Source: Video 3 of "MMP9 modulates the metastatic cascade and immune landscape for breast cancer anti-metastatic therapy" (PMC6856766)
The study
The authors use MMTV-PyMT mice, which develop mammary tumours, to study how the lung becomes a site for metastasis. They test SDS3, a blocking antibody against the active forms of MMP2 and MMP9.

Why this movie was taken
It is part of the description of where injected SDS3 goes. An MMTV-PyMT; ACTB-ECFP mouse received VO-PyMT-GFP-Luc tumour cells intravenously. One week later its lung was imaged by time-lapse confocal microscopy ex vivo (excised, agarose-inflated lung). Fluorescent SDS3 (HyLite 555) was injected 24 h before imaging; near-infrared 10-kD dextran and anti-Gr1 antibody (marks neutrophils and monocytes) 5 h before. Stated colours: green, VO-PyMT tumour cells; red, SDS3; white, dextran and anti-Gr1. The caption does not explain the yellow areas or the widespread green mesh, nor how ECFP is displayed. Single panel; scale bar 100 µm. The printed clock runs from 0 to 4 h 54 min 40 s over 81 frames (about 3.7 min apart if evenly spaced). A rainbow bar labelled "Time" is not explained.

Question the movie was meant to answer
Where are the SDS3 and the dextran/Gr1 signals in the lung relative to the tumour cells, and how do they behave over time?

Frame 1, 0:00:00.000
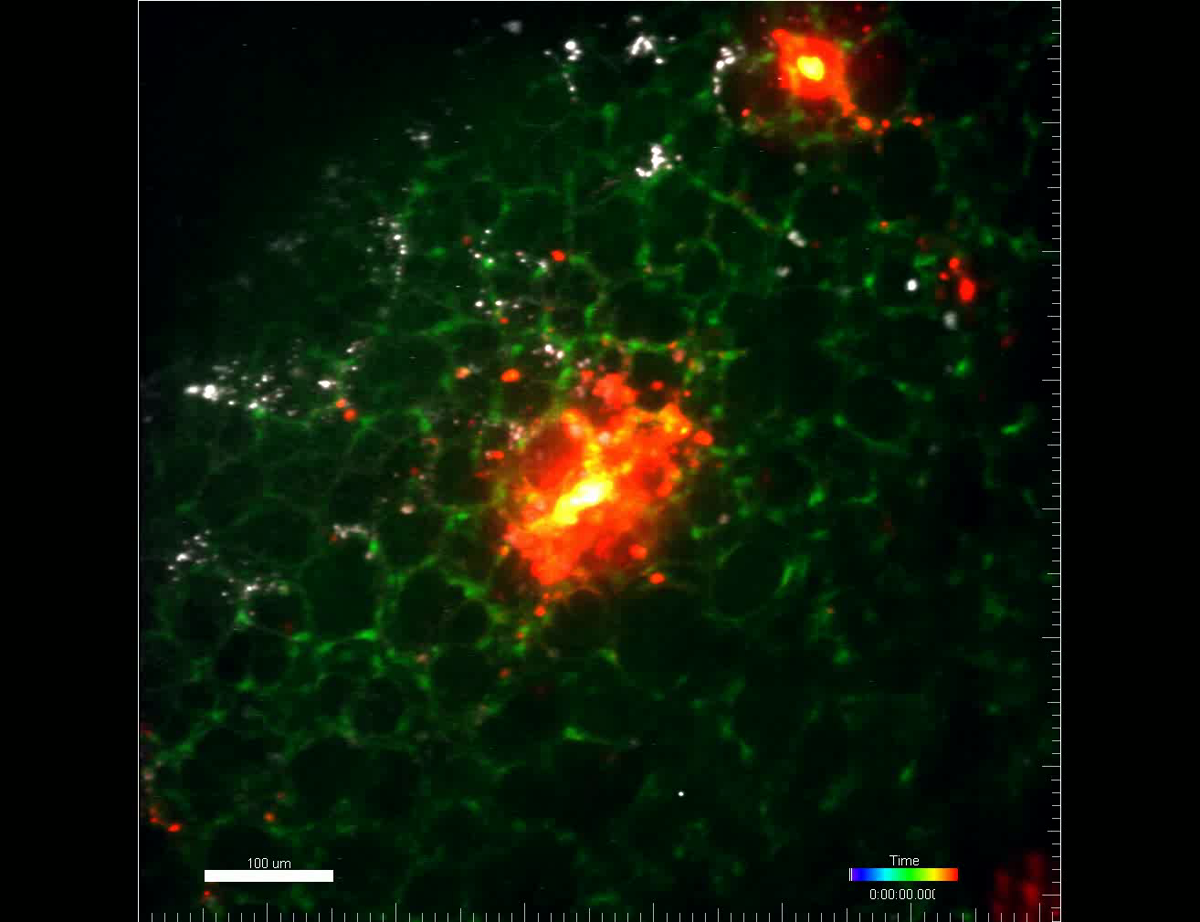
This is an excised, agarose-inflated mouse lung seeded with mammary tumour cells a week earlier. Its alveoli are the dark, rounded spaces about 50 µm across, and the thin septa between them normally carry capillaries and resident immune cells. The septal mesh shares the GFP tumour cells' display channel, so it probably reflects host ECFP or autofluorescence rather than tumour.

Metastases can remodel this tissue with proteases such as MMP9, made by tumour cells or recruited myeloid cells. SDS3 binds active MMP2/9, and after 24 h its signal should report antibody retained on target or taken up by phagocytes. Dextran and anti-Gr1 share one channel, so phagocytes that took up dextran cannot be separated from neutrophils and monocytes.

SDS3 is already concentrated in two foci, the larger roughly 150 µm across. Each surrounds a much smaller core of strong GFP-channel signal, about 65 µm long in the larger focus and 20 µm across in the smaller. These are probably tumour colonies: when the paper shows this recording without SDS3 both cores stay bright, so SDS3 bleed-through does not create them. Both cores also carry dextran/Gr1-channel signal, strongly in the larger; this could be trapped dextran, Gr1 cells or bleed-through from the very bright core. Around the larger core, SDS3 fills rounded, cell-sized bodies, suggesting labelled host cells packed around tumour, and similar bodies are scattered in nearby septa. A dim, blurred third SDS3 group far from both foci shows no GFP core. Outside the cores, dextran/Gr1 puncta mostly cluster along septa, with a few at the larger focus's margin. With no blood flow, the movie tests how cells already in the tissue behave.

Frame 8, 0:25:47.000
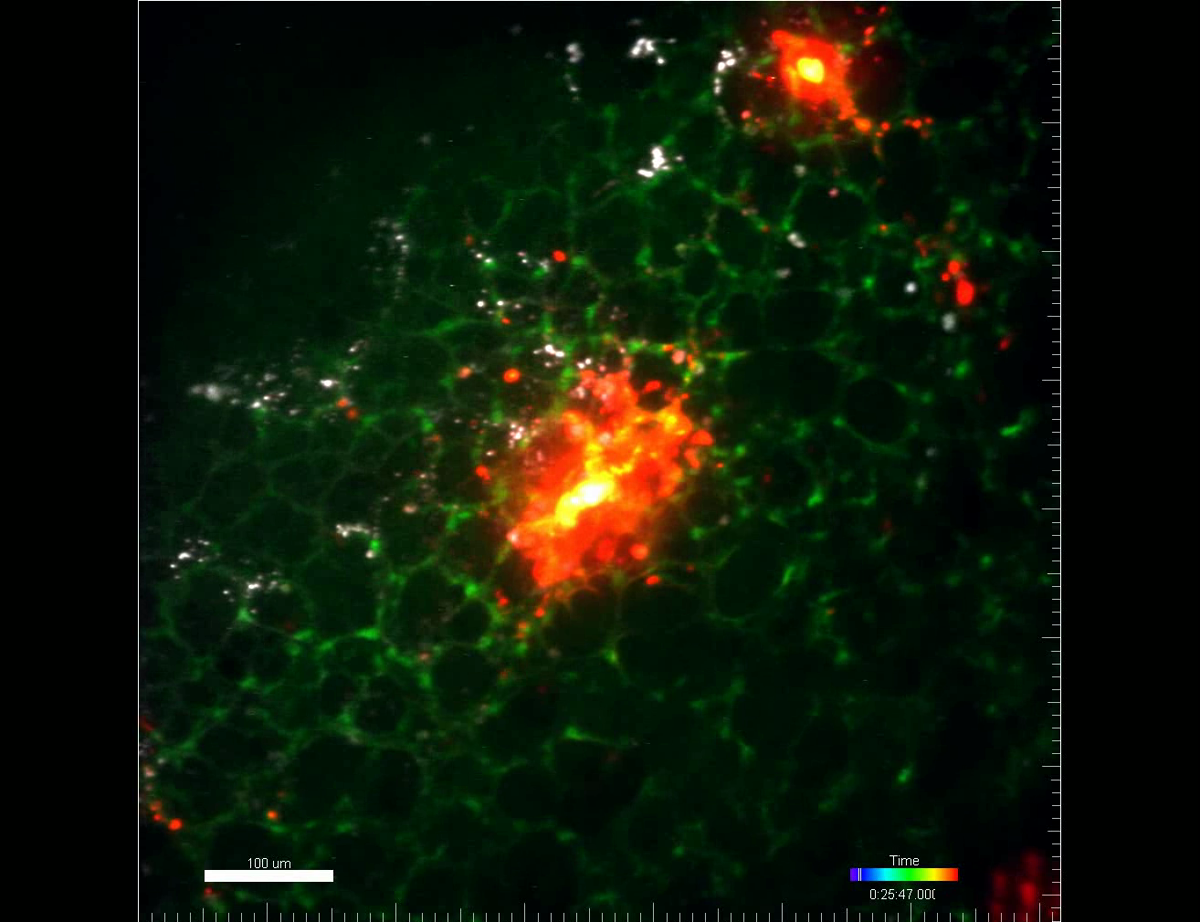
Individual SDS3-carrying cells shift and change shape around the tumour foci, while the foci themselves stay put. Beside the larger focus, one elongated body rounds up and ends about 15 µm away, making most of that move in the first 15 minutes and then nearly stopping. Other bodies on its margin change outline, and those beside the smaller focus rearrange. The overlap cores and nearby septa hold position, so tissue drift does not explain these local moves.

This strengthens the idea that part of the SDS3 sits in or on living host cells, probably phagocytes such as macrophages, since antibody fixed in matrix would not move this way. It does not show whether SDS3 was bound to MMP2/9 or simply swallowed. Most dextran/Gr1 puncta stay in place, as expected of stationary cells that have stored dextran, though arrested neutrophils or monocytes would look similar. Dimming of some outlying puncta, with the septa nearby, suggests a small focus change rather than cell loss.

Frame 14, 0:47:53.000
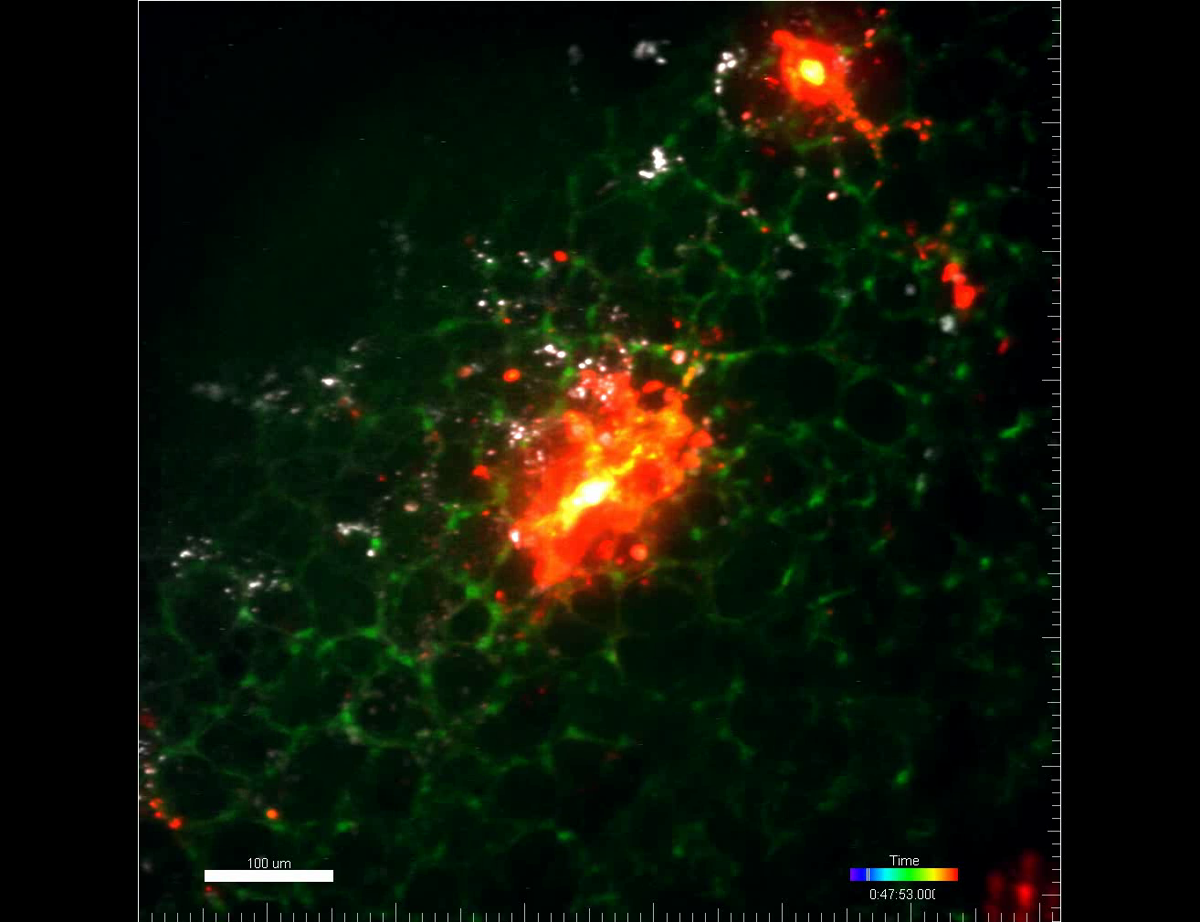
SDS3-carrying cells keep rearranging locally around the tumour foci, while the foci stay where they were. In the septa beyond the larger focus, two neighbouring SDS3 bodies change shape and draw into contact. At that focus's margin, small SDS3 bodies appear near the adjoining septum and an elongated one disappears from the opposite side. These are short-range changes with no net flow toward or away from tumour, which fits phagocytes probing in place better than recruitment. Cells leaving or entering the imaged depth could look the same.

Dextran/Gr1 puncta gradually become clearer within one end of the larger SDS3 mass. Some SDS3-bearing cells there may also have swallowed dextran or be Gr1-positive, or the two labels may lie in neighbouring cells. I would not call this new uptake: distant puncta and their surrounding septa dim over the same period, so a slow shift or tilt of the tissue in focus could reveal puncta already there.

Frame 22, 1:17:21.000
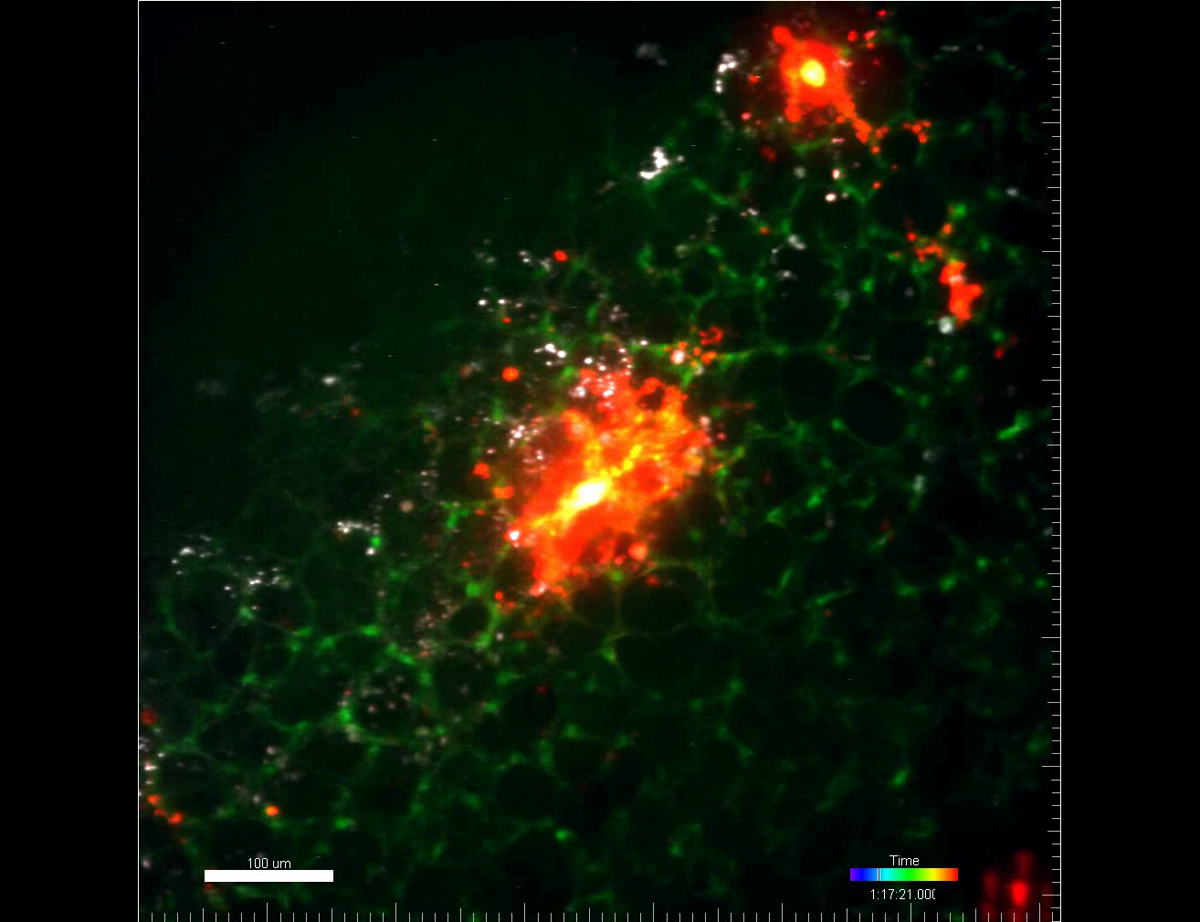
SDS3-carrying cells go on remodelling in place around tumour, with no net recruitment or dispersal. Where a septum meets the larger focus, several small SDS3 bodies gather late in the interval as an outlying one disappears; they could be fragments or protrusions of one cell, or several cells. The contacting pair in the septa stays together but becomes lobed, and the smaller focus gains a rounded lobe on its margin. Both overlap cores stay put, as expected of anchored tumour colonies.

Beside the larger focus, one body carrying both SDS3 and dextran/Gr1 signal holds its position while its neighbours rearrange. It is probably a settled phagocyte holding both labels, though two overlapping cells remain possible. Most other dextran/Gr1 puncta also keep their places. Those farthest from the foci fade further where they sit, so the slow focus change probably continues, and it could also explain some SDS3 bodies brightening in the septa near the pair.

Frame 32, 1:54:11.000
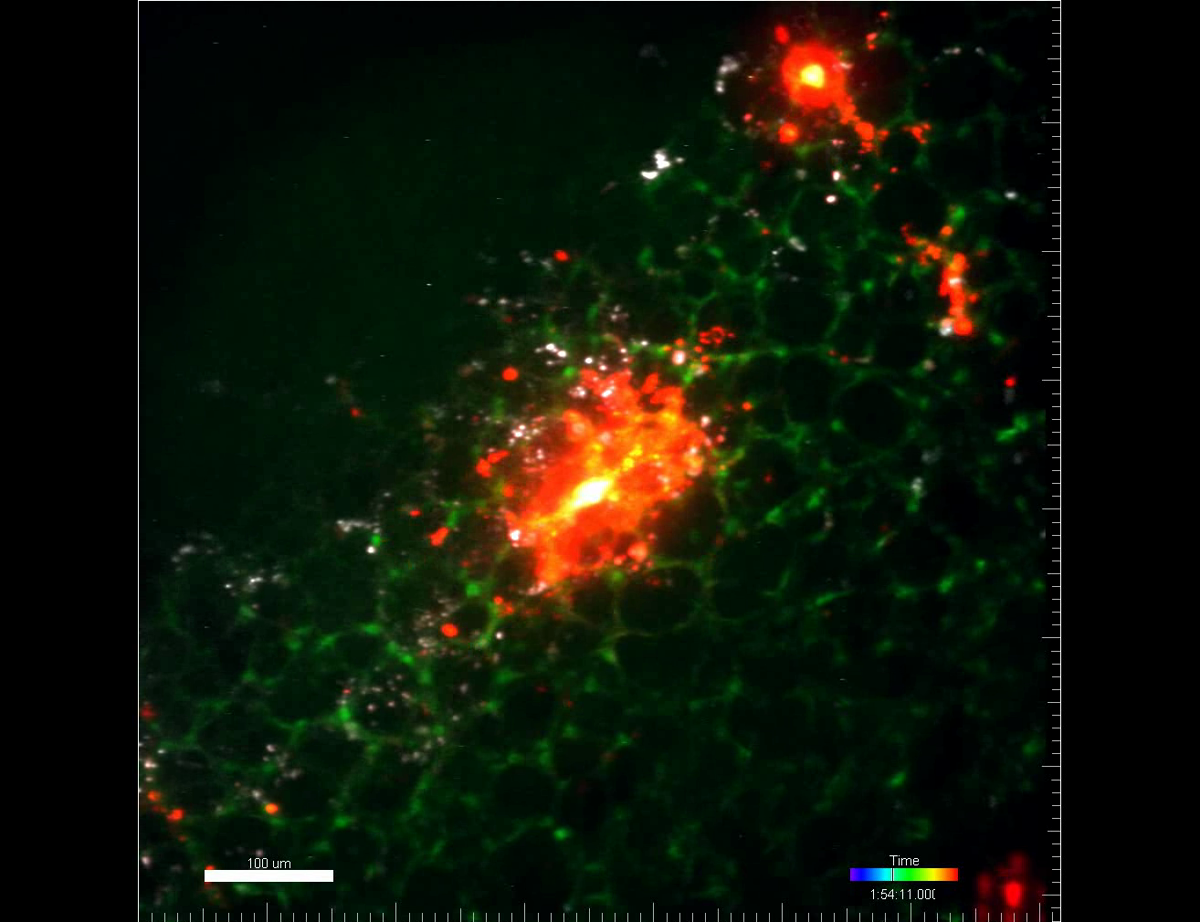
Some SDS3-carrying cells now look migratory rather than confined to probing in place. Beyond one end of the larger tumour focus, a rounded body appears early and, if it is the same cell throughout, travels about 50 µm outward through the septa in roughly 25 minutes, with pauses. That pace (about 2 µm/min) suits a crawling leukocyte, and neighbouring dextran/Gr1 puncta stay put, so tissue drift does not explain it. A second body nearby moves outward, then partly back, which suggests local patrolling rather than directed exit. This qualifies my earlier reading of only short-range movement, and it strengthens the case that living cells carry some SDS3.

The lobed pair in the distant septum stretches into a thin, beaded chain ending in a rounded lobe beside a nearly stationary dextran/Gr1 body. This is probably phagocytes reshaping along the alveolar wall. The smaller focus loses angular lobes and gains a rounded body on its margin late on. Both tumour-associated cores stay anchored.

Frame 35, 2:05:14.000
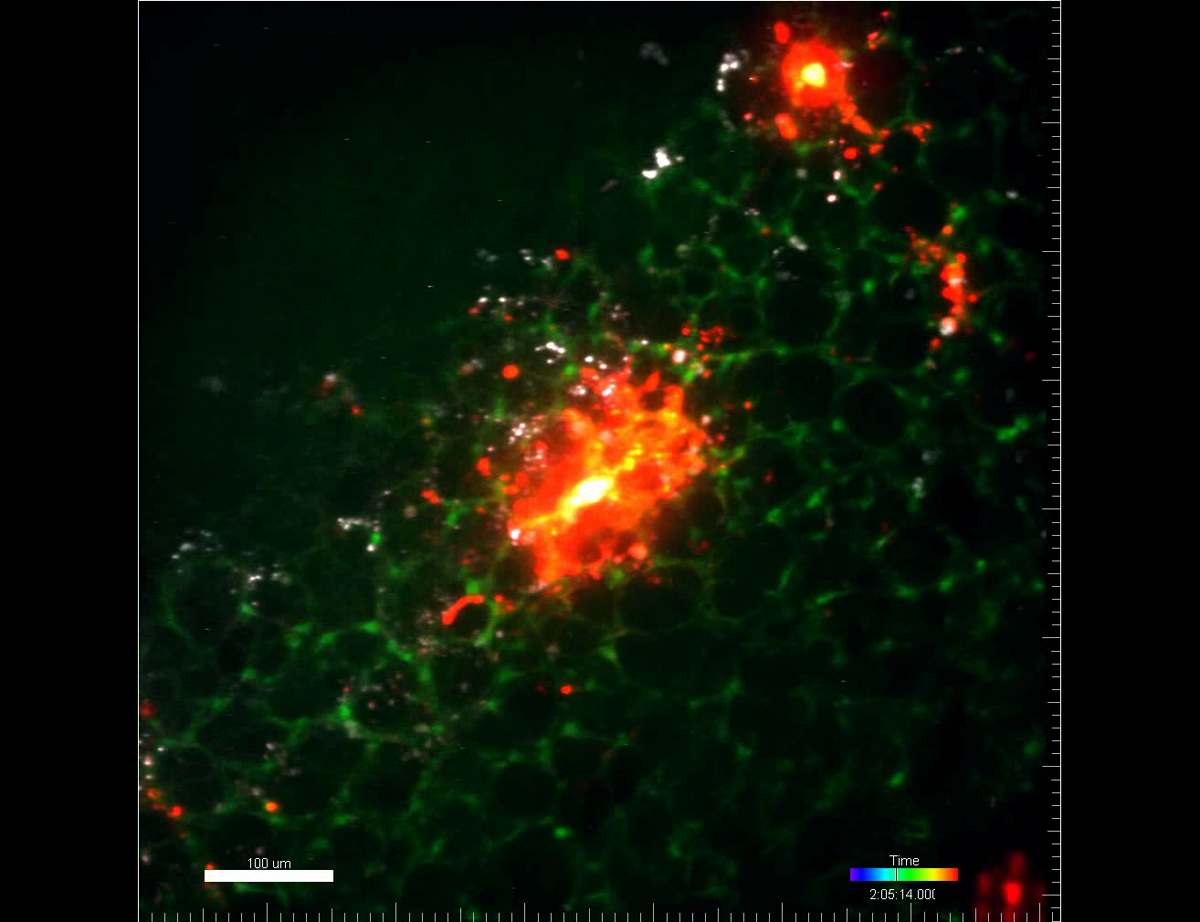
Migratory behaviour continues around the larger tumour focus, where SDS3-carrying cells round up, stretch and make contact along alveolar walls. Just beyond that focus, a rounded body, probably the outward traveller, pauses for about 7 minutes while a second, elongated body appears on the wall beside it. In the last 4 minutes, one curved strand about 35 µm long, following the alveolar edge, takes their place. This could be two phagocytes in contact or one cell stretched along the wall; the spacing between frames cannot settle it.

The slow focus change reverses in this same last step: some septa and outlying dextran/Gr1 puncta near the larger focus sharpen again in place, while those on its other side begin to soften. That supports a focus change rather than cell loss as the cause of their earlier fading. It also means that sudden events at this moment are weak evidence of cell behaviour. The distant chain loses its terminal lobe, leaving smaller bodies beside a dextran/Gr1 companion that stays put, and this may be a cell leaving the imaged depth.

Earlier, at steady focus, a lobed body on the focus's flank resolves into separate rounded ones. Another body appears abruptly in the outer septa, then barely moves, so it may have entered the imaged depth. Both tumour-associated cores remain anchored.

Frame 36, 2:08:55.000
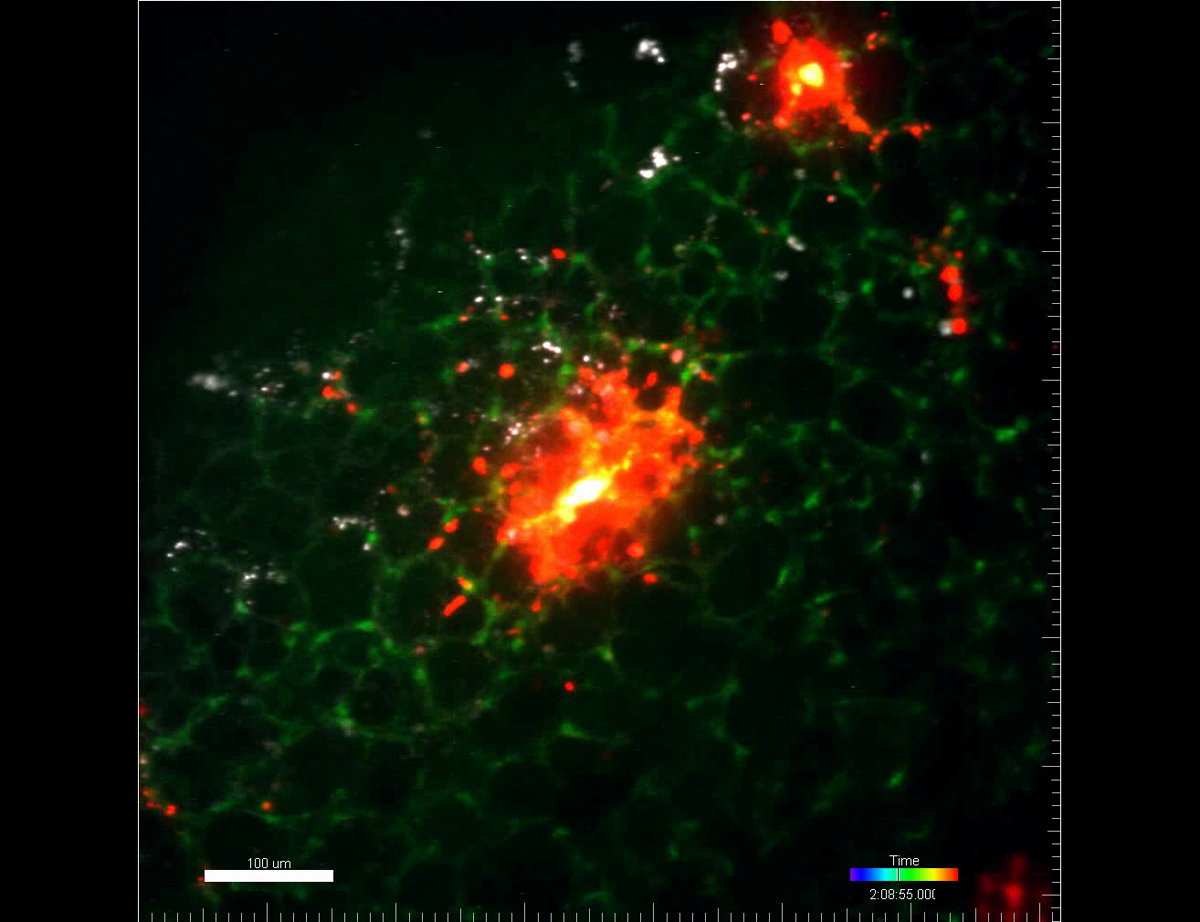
The imaged plane shifts abruptly here, so most of the change is probably tissue moving in depth rather than cells migrating. Alveolar septa and dextran/Gr1 clusters beyond the larger focus sharpen together over a wide area within 4 minutes, while puncta on the opposite side of that focus fade. Phagocytes could not arrive in such numbers, across whole alveoli, in that time.

Against this, the curved SDS3 strand on the alveolar wall becomes a straight rod about half as long, with a separate small body near its former far end. That fits two phagocytes parting or one cell retracting, but a tilted cell partly leaving focus would look the same. Two rounded SDS3 bodies on the larger focus's flank may have moved or just come into view.

The distant chain again shows a terminal lobe beside its dextran/Gr1 companion, so the loss I noted earlier may have been a depth effect. The smaller focus looks more angular, but both tumour-associated cores stay anchored.

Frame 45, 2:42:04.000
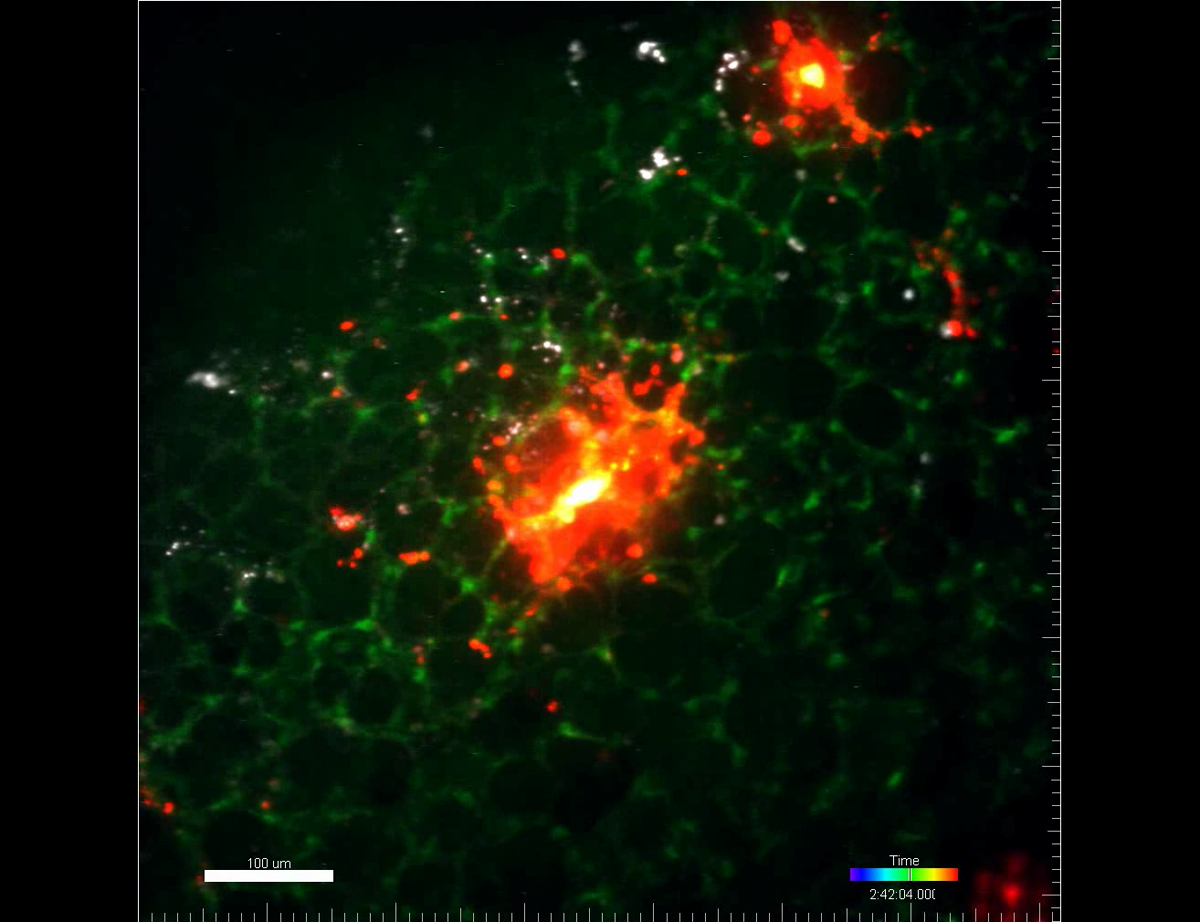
SDS3-carrying cells now move outward as a loose group from the larger tumour focus. Several rounded and elongated bodies on its flank spread through the neighbouring septa, and the leading ones reach a dextran/Gr1 cluster on the alveolar wall within about 22 minutes. If that front is one cell throughout, it covered roughly 70 µm at about 3 µm/min, a plausible pace for a crawling leukocyte. The cluster and septa stay put, so this is real migration, and it qualifies my earlier view of no net dispersal.

SDS3 and dextran/Gr1 then overlap at the cluster to the end of the interval, as followers stretch, round up and regroup nearby. The labels probably sit in touching or stacked cells. A local chemoattractant could draw them there, though a shared path along the septum would look similar.

The rod-like body also ends up about 40 µm away, reshaping repeatedly. The smaller focus gains a persistent marginal body, and the distant chain thins but keeps its dextran/Gr1 companion. Both cores stay anchored.

